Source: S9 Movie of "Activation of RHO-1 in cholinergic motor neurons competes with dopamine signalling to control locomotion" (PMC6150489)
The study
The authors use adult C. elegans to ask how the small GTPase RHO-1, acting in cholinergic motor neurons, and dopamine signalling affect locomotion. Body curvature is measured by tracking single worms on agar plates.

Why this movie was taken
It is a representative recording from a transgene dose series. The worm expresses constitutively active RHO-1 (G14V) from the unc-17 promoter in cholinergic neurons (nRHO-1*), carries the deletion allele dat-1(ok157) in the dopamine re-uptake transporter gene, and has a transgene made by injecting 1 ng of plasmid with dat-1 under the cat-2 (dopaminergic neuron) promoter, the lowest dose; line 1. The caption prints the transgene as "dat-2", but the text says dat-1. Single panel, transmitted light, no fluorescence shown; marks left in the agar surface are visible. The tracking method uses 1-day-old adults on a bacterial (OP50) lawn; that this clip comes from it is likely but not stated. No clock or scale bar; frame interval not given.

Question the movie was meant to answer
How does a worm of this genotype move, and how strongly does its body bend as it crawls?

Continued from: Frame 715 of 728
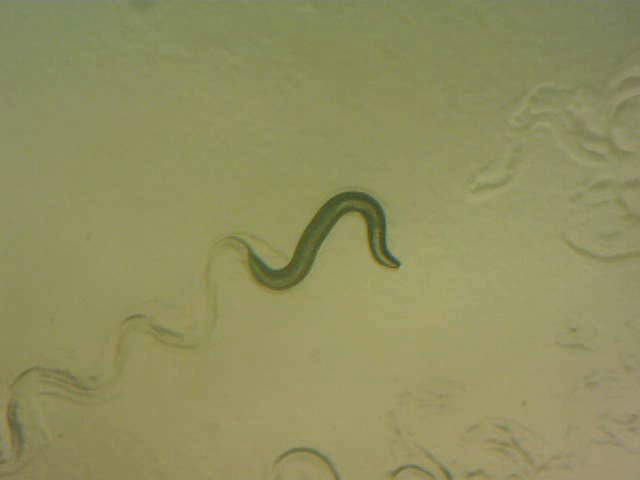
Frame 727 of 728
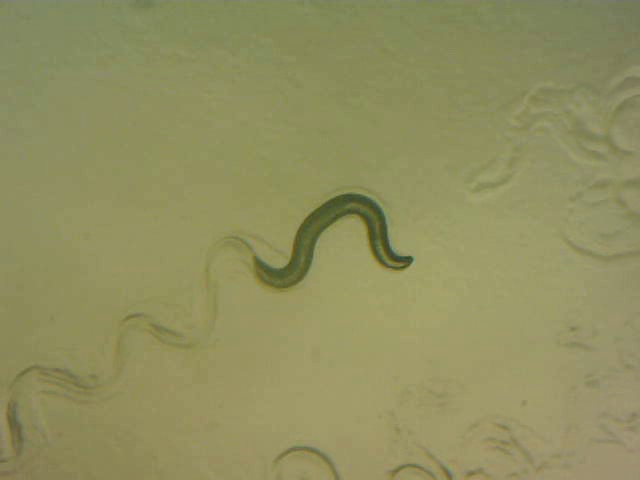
The worm carries its sustained nose reversal into a new head bend. The nose flexes steadily further outward and ends as an upturned hook, and the front of the head behind it also swings to the new side. Head motor neurons have therefore probably switched sides, making a true head bend more likely than foraging, although the neck arch persists and the recording ends before a full switch.

Against a stationary plate the tail advances roughly 6% of body length, at least its average pace, so propulsion continues as the head bends. The neck arch stays near its place on the agar but broadens into the trunk behind it, while the rear trough narrows and stays deep. Proprioceptive coupling is probably recruiting midbody muscle into the arch, with slight slip.

Across the movie, this animal crawls forward in coordinated, mostly deep waves, with repeated nose reversals and bends on one side that regularly open at midbody. From this recording alone, its bend depth cannot be assigned to RHO-1, dopamine or the low-dose dat-1 transgene.

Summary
The worm crawls by making alternating head bends and passing them tailward. Cholinergic motor neurons contract muscle on the inside of each bend, inhibition relaxes the opposite side, and proprioceptive coupling probably hands the bend to the next segment. The agar grips each bend, so the body threads through it and advances.

No clock is shown, so times are frame numbers. From a deep S at frame 1, the worm went forward by about eight half waves by frame 683, roughly one per 85 frames and a third of a body length each. No sustained reversal was seen. Progress was uneven: it almost stopped around 188–197, 341–349, 492–504, 590–598 and 670–678, and surged between, for example near 230 and 522. Steady crawling through frames 283–287 was only slightly slow.

Nose reversals sometimes fell back before the neck switched sides (249–263, 287–379, 491–503) and sometimes grew into a new bend (519–555, 591–683). Bends stayed nearly fixed on the agar, but the arches on one side opened as the midbody entered them (near 235, 395, 547). A new head bend was beginning at 727.

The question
This worm moves forward in coordinated waves with deep bends, about one full wave along its body. Mean curvature along the body, measured from its outline, averages about 5.5 radians per body length. It is highest near frames 37 and 727 (about 6.5) and lowest near 259 and 587 (3.4–4), when the head straightens and the midbody arch is open.

Companion movies of the same paper give context. The wild-type worm has longer, shallower waves (about 4.3). The nRHO-1* worm coils over itself and hardly travels. The nRHO-1*; dat-1 worm without a transgene crawls in deep waves (about 5.6), almost the same as this animal. The worms with 10 ng and 20 ng of dat-1 transgene coil tightly again. This 1 ng worm therefore looks like the unrescued double mutant: too little re-uptake may have been restored to lower dopamine signalling. With one animal per clip this is suggestive only, and no speed in real units can be given. In other work, active Rho in cholinergic neurons gives a loopy, slow posture, and dopamine acting through DOP-3 dampens NCA channels that act downstream of Rho (PMC5638609), which would fit.

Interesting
1. The nose often reverses while the neck keeps its bend (249, 287, 487, 591, 691). Nose and neck muscles may be under partly separate drive, with foraging riding on the crawling wave. I am fairly sure of the pattern but not of its cause. Calcium imaging of RMD and SMD neurons, and comparison with wild type, would test it.

2. Flattening is one-sided. All four arches on one side lost curvature at midbody (from about 10 to 5–7 radians per body length) and partly regained it toward the tail, while the opposite bends kept theirs. The side is not identified. A dorsal–ventral imbalance in motor drive is possible, since the cholinergic AS neurons excite only dorsal muscle (PMC6173582), but uneven grip on the agar could do the same. Confidence is good for the pattern, low for the cause. Marking the vulva, imaging muscle calcium on both sides and tracking more animals would test it.

3. The view is recentred about every 100 frames, each time after a similar distance, so the rhythm simply follows the worm's own progress. Three of the near-stops, however, began within about ten frames of a recentring (179, 491, 591), while others did not (341, 670), and recentring at 85 was followed by fast crawling. Plate movement might briefly stall the worm through touch-sensitive neurons, or this is chance. Confidence is low. Randomly timed stage moves, a fixed-stage control and touch-insensitive mutants would test it.

